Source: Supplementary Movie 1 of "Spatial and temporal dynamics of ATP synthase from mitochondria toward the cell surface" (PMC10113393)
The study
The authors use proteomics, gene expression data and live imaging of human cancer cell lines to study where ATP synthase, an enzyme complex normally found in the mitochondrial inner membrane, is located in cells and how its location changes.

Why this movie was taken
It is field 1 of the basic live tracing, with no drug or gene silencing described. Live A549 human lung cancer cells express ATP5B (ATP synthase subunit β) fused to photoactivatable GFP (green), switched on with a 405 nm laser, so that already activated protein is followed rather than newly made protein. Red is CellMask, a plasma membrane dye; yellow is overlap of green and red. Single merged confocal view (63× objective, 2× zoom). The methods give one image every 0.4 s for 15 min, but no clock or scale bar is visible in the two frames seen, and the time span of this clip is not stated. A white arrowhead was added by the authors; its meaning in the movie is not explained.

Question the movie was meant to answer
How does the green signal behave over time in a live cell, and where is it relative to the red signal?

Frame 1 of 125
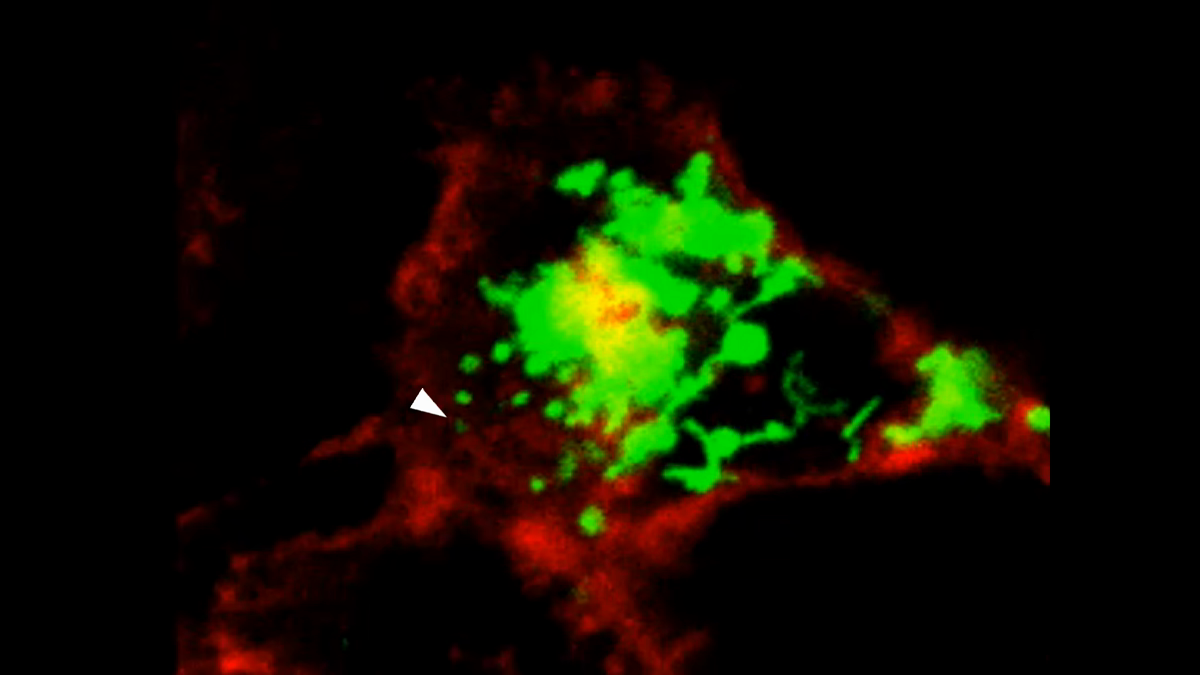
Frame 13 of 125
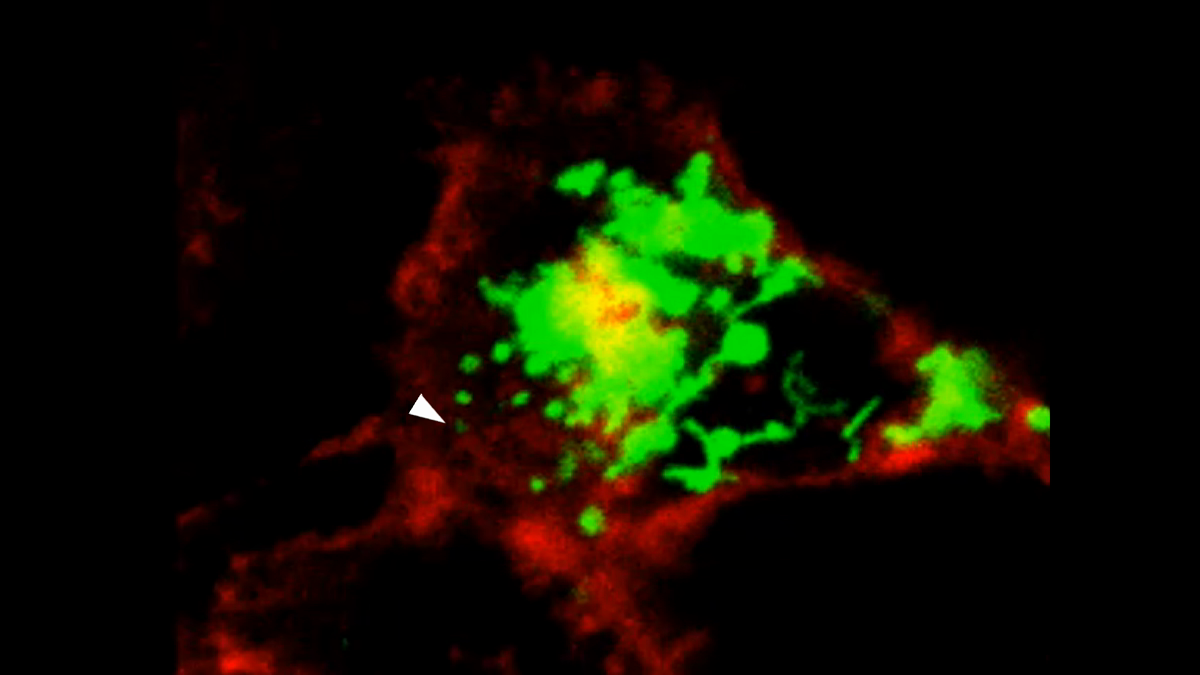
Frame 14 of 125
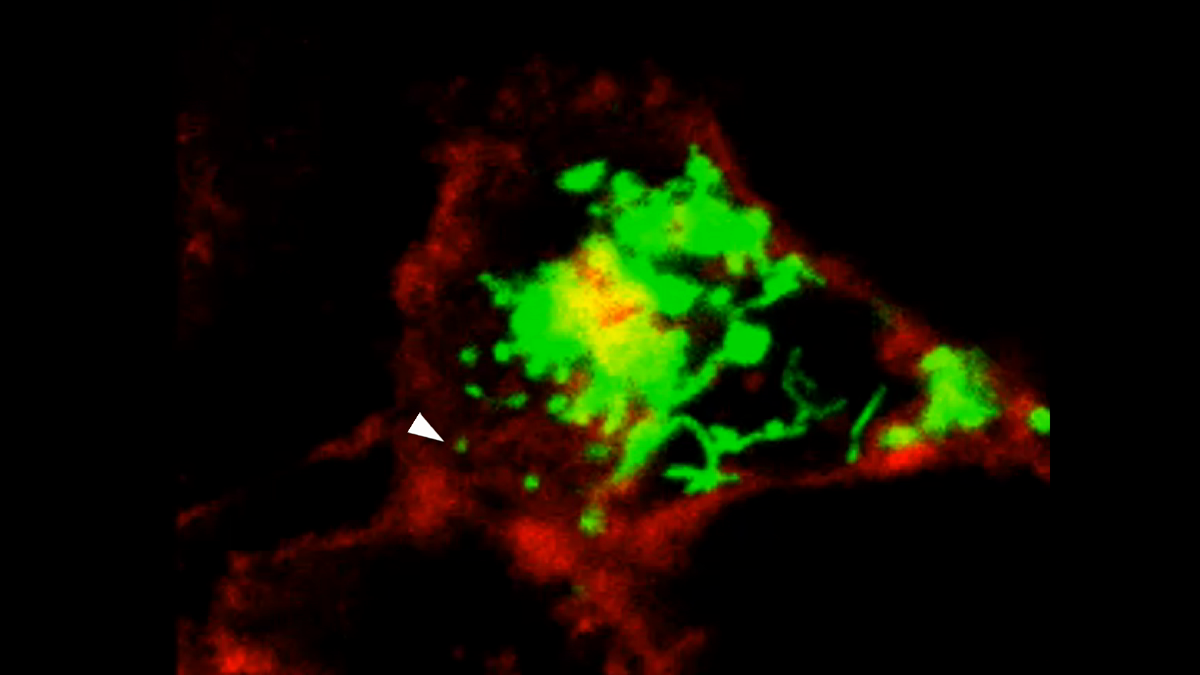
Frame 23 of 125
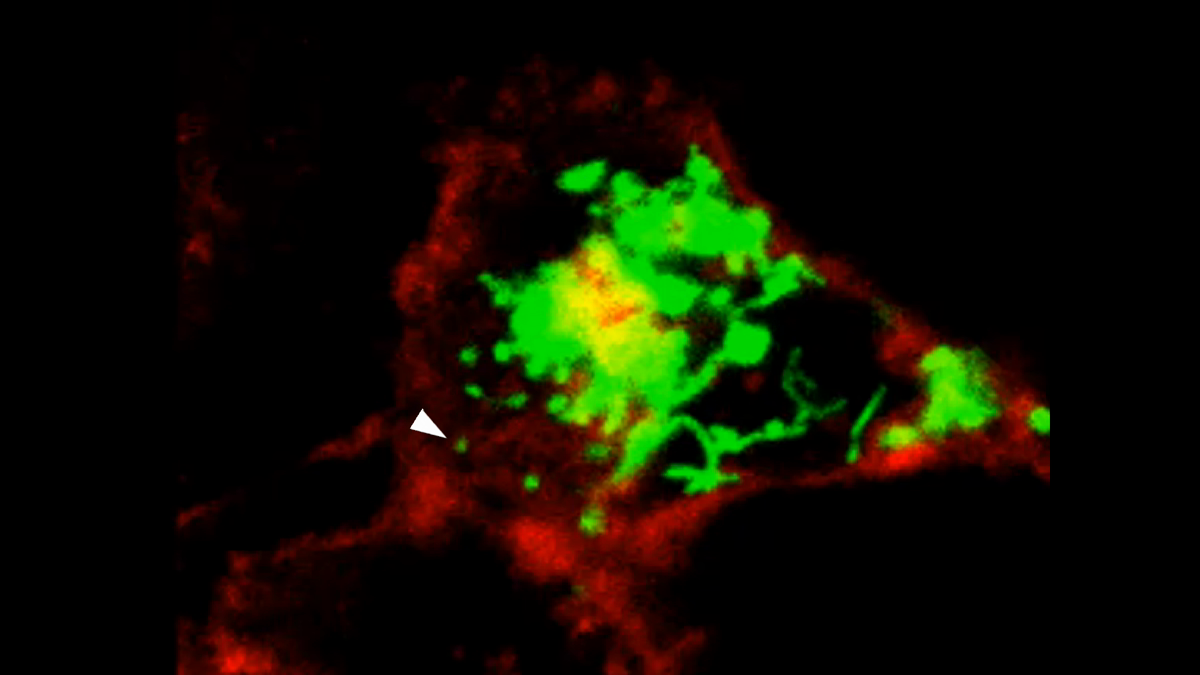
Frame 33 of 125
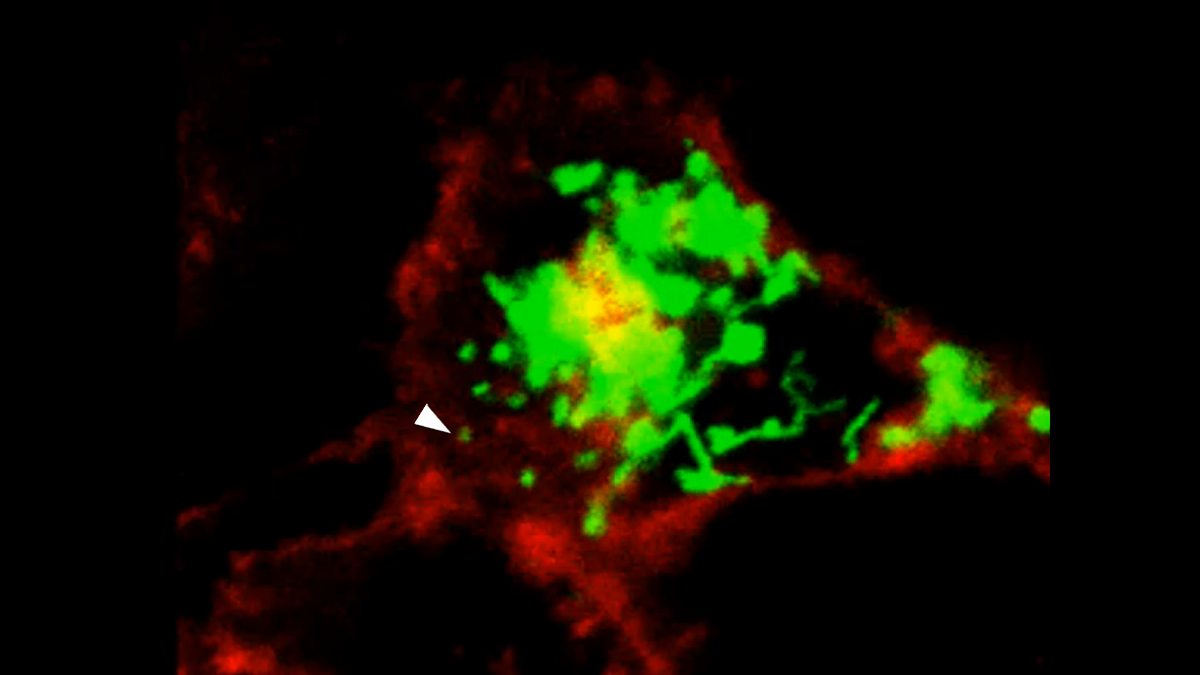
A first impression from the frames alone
One small ATP5B body makes net progress to a membrane-rich corner, with one reversal, then stalls as a compact spot. Seen: across the distinct images the body shifts outward (14), partly back (33), then outward (51, 70). It then keeps its place at the inner edge of dense CellMask signal (70, 89, 108) while other ATP5B bodies rearrange. The margin and nearest neighbour move little, so cell drift does not explain it. Known: organelles carried by opposing motors reverse, and cortical actin can slow or capture them. Inference: already made ATP5B may travel outward in a discrete carrier and pause before any delivery. Its identity across the gaps between images, its carrier type and its fusion with the membrane are not shown.

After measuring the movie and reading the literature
Marked mitochondrial body backtracks, then parks by membrane
In seven images of one living cancer cell, one tiny body carrying a mitochondrial protein moved about 2 micrometres toward a patch rich in membrane dye, with one step back, and stayed at the patch's edge for the last three images, which is ordinary behaviour for a small mitochondrion.

One spot of ATP5B-paGFP, marked by the authors, does travel to the edge of a CellMask-rich patch, with one step back. That is 1 body in 1 cell, 7 distinct pictures; in the rest of the 125 frames only the added arrowhead slides. What would explain it, microtubules, motors or actin capture, cannot be tested here, and the one test of special directionality that could be run came out against it.

Measured without the arrowhead, the spot steps about 0.8 um outward, 0.5 back, 1.2 and 0.7 outward, then less than 0.1 twice. Its distance from the bright red edge falls from 2.0 um to near zero, rising once. The cell does not drift and the red patch's centre wanders only about 0.2 um, although the patch spreads toward the spot late on, which contributes a little to the final contact. Lengths use an inferred scale. A second, differently cropped movie of the same cell catches a green spot at its lower border only in the picture of the backward step, among the six that overlap. This is the same raw data, so it supports but does not replicate.

Against a directed, captured carrier: unmarked bodies are equally straight (0.33-0.71 versus 0.63), one moves 1.85 um another way and pauses, and the neighbour away from the patch is nearly as still at the end. The stall lasts three pictures, about 8 s, and ends with the clip. The spot was chosen because it arrived. It brightens threefold, probably coming into focus, so its identity across the first gap is least certain. Red overlap within it is also high before arrival.

The simplest account, inferred, is a small mitochondrion moving normally. About 98% of ATP5B-paGFP lies in mitochondria. Its net speed, about 0.085 um/s, lies within control values in Fig. 5f; along its path it is about 0.14 um/s, in the upper tail. Green is retained at the edge, so no fusion is seen, and one confocal plane cannot establish membrane contact.

The paper shows the arrival: Fig. 1e left is this spot at 244, 252 and 256 s, matching pictures three, five and six. It begins at the step-back position and so reads as a direct run. The times imply about 4 s per picture, not the 0.4 s in Methods. Passages read do not mention the reversal or pause.

Reversal, pausing and anchoring of mitochondria are established (PMC8077471), as is transport to the tumour-cell cortex by KIF5B (PMC5187409). Observation confirmed; biology known.

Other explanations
Probabilities overlap and do not sum to one. 
1) Undirected motion of a small mitochondrion, chosen by the authors because it ended at membrane (about 40%). For: unmarked bodies are equally straight, one also pauses, six steps only. Against: longest path of the five bodies; two of its steps (0.80, 1.17 um) exceed the largest unmarked one (0.64), a third (0.66) equals it. 
2) Different bodies entering the plane in turn (about 8%). For: image 1 is three times dimmer, gaps about 4 s. Against: one isolated spot each time, next body over 1 um away, steady brightness in images 2-4 and 5-7. 
3) Drift or movement of the red patch as the main cause (under 5%). Against: field shift at most 0.35 px, patch centroid wanders about 0.2 um. For a small part of it: late growth of the red patch toward the body. 
4) Capture by cortical actin or plasma membrane (about 8%). For: three images within 0.02-0.30 um of the edge, depending on threshold. Against: stall cut off after about 8 s, neighbour away from the patch nearly as still, single confocal plane. 
5) Non-mitochondrial carrier (about 5%): not excluded here; disfavoured by the 98% overlap.

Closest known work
Nearest opened: PMC10113393 (source; text passages and Figs 1 and 5): the same body arriving at membrane; differs only in not describing the step back and pause. PMC8077471 (review, opened passages): mitochondrial transport is bidirectional with frequent pauses and directional changes (stated for axons, same machinery in all eukaryotic cells), with docking to actin or microtubules; covers both in general. PMC5187409 (opened passages): KIF5B and Miro move mitochondria to the cortical cytoskeleton of tumour cells, small ones at up to 0.25 um/s; no ATP5B-to-surface claim. PMC7370230 (opened passages): Drp1 binds KLC1 and promotes mitochondrial transport in muscle. PMC8319186 (abstract only): TRAK2 links kinesin-1 and dynein. PMC9065997 (abstract only): Myo19 moves mitochondria on actin. Left as new: nothing biological; only the note that Fig. 1e omits the earlier advance and reversal.

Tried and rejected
Template matching of Movies 1 and 2 gave no usable alignment (peak about 0.65, unstable); the time match uses body arrangement by eye. Local red registration was contaminated by the arrowhead, replaced by red-patch centroid. Following the body beyond its stall in Movie 2 failed because it is outside that crop. Green loss at the edge, as fusion would give, was looked for and not seen; no positive fusion case was measured with the same method, so this is weak evidence. Movie 2 and 3 marks were located but not validated as tracks. No significance test: six steps of one author-chosen body.

